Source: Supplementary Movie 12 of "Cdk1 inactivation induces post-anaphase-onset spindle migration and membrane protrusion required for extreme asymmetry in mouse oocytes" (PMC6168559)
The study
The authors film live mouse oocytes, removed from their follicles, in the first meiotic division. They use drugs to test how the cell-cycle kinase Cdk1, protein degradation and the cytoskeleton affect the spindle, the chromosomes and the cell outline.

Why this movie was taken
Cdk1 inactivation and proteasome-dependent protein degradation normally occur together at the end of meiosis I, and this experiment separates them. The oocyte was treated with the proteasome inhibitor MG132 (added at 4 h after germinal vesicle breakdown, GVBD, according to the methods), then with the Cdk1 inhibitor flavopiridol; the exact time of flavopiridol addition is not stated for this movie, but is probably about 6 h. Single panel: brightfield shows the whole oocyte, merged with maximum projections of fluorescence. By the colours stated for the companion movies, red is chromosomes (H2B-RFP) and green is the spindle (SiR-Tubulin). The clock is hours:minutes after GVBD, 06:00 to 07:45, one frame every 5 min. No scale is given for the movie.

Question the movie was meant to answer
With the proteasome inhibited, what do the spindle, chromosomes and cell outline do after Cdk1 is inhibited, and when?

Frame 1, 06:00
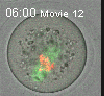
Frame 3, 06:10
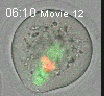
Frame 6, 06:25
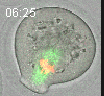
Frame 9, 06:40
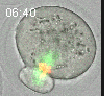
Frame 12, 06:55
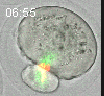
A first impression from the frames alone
Protrusion and outward shift of the spindle-chromosome complex proceed without anaphase. Seen: the cortex flattens at 06:05 and bulges by 06:10. The spindle and chromosomes then shift toward the protrusion relative to the cell body, and a lobe encloses the outer half-spindle by 06:40, while H2B-RFP stays in one mass. Known: the late outward shift and polar protrusion normally accompany anaphase. Inference: lowering Cdk1 activity may be enough to start both, with neither proteolysis nor chromosome separation needed as the trigger. Cell-body recoil, flow and spindle pushing remain possible drivers.

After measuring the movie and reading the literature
Mouse egg buds without separating its chromosomes
In this one mouse egg, with protein destruction blocked and the main cell-cycle kinase inhibited, the spindle moved outward and a bud formed within minutes although the chromosomes stayed in one mass; the source paper already reports this.

At the end of meiosis I, Cdk1 falls, securin is degraded, chromosomes separate and the spindle pushes out a polar body. This movie separates Cdk1 loss from proteolysis. The movie itself contains no MG132-only control, no second inhibitor and no securin or cyclin B signal, so cause rests on the paper.

Seen, in one oocyte: the cell flattens over the outer pole at 06:05, bulges at 06:10, and by 06:40 has a lobe around the outer half-spindle. Relative to the cell body, the chromosomes move from 0.28 to 0.65 of the radius; two fits agree. Only about a third of this is visible in raw coordinates, because the body moves back. The shift therefore survives the first reader's refutation test. Applied to Movie 10 the same measurement gives 0.21 to 0.52, there mostly raw movement; in untreated Movie 4 it gives 0.52 to 0.60 over seven hours with no bud. The recoil is thus not general.

The chromosomes form one mass through 06:55; the test detects separation in Movies 8 and 9. Two findings limit the phrase 'without anaphase'. The spindle lengthens by 12-16% in the first 10 min before shortening, and after 07:00 the chromosomes are stretched through the furrow, with two pieces at 07:45. I read the latter as the furrow trapping unseparated chromosomes, as the authors do.

Protrusion without normal anaphase appears in 3 of 3 opened movies combining flavopiridol with absent proteolysis (Movies 10-12). Movie 11 was already pointed at its first frame and was judged by eye.

Best explanation: Cdk1 inhibition triggers spindle advance and protrusion (0.85). The paper supports it with 25 MG132 + flavopiridol oocytes, 16 with APCIN and 13 with RO-3306, all faster than 33 untreated. MG132 keeps cyclin B1 and securin stable, and the MG132-only cells pictured stay round. Without a spindle flavopiridol fails to cause protrusion (n = 21), and it raises F-actin within minutes (n = 15). Actin dependence was shown in anaphase oocytes, not in MG132-treated ones. Off-target effects and leaky proteolysis in this particular cell remain untested.

Nothing here is new. Fig. 2h shows matching frames, Fig. 2e plots the timing, and the text and movie description state the conclusion. Three searches found no closer independent report. The first reader's inference was right and was the authors' published point.

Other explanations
1. Drift or recoil alone: rejected; the shift grows after subtraction and repeats in Movie 10 with mostly raw movement. 0.02.
2. Ordinary anaphase under leaky MG132: early 12-16% spindle lengthening is compatible; one H2B mass to 06:55, later stretching across the furrow, and stable securin argue against. Securin was not measured in this oocyte. 0.05.
3. MG132 alone causes protrusion: pictured MG132-only oocytes stay round; no such movie was opened. 0.02.
4. Off-target flavopiridol effect: untested in the movie; RO-3306 in the paper argues against, though its protrusion is somewhat slower. 0.06.
5. Chromosomes or cortical relaxation without a spindle: nocodazole + flavopiridol gave no protrusion (n = 21), and protrusions receded if the spindle collapsed. Not tested with MG132. A contribution is possible; as the sole trigger, below 0.02.

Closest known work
PMC6168559, the source (opened): same result, same oocyte. What is left as new: only body-relative tracking in one or two oocytes, no new biology.
PMC3179692 (opened, one passage): cap protrusion and midzone furrowing in the second meiotic division; no Cdk1/proteasome test in the passage.
PMC3969274 (opened, passages): Cdk1 inhibition triggers securin loss through APC/C-Cdc20 in mouse oocytes, which is why a proteolysis block matters; protrusion not addressed there.
PMC7341875 (opened with a keyword search, only references returned; abstract): post-anaphase spindle acceleration and Nampt.
PMC3690527 (abstract only): Cdc42 promotes polar body protrusion.

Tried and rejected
Drift as the whole cause; chromosome separation hidden before 06:55; repeated frames (consecutive frames all differ); MG132-alone protrusion (still images only); body recoil as a general mechanism (not repeated in Movie 10). My earlier wording 'no anaphase-type elongation' is narrowed: a brief lengthening is present. Movie 11 could not be scored by the chromosome test.

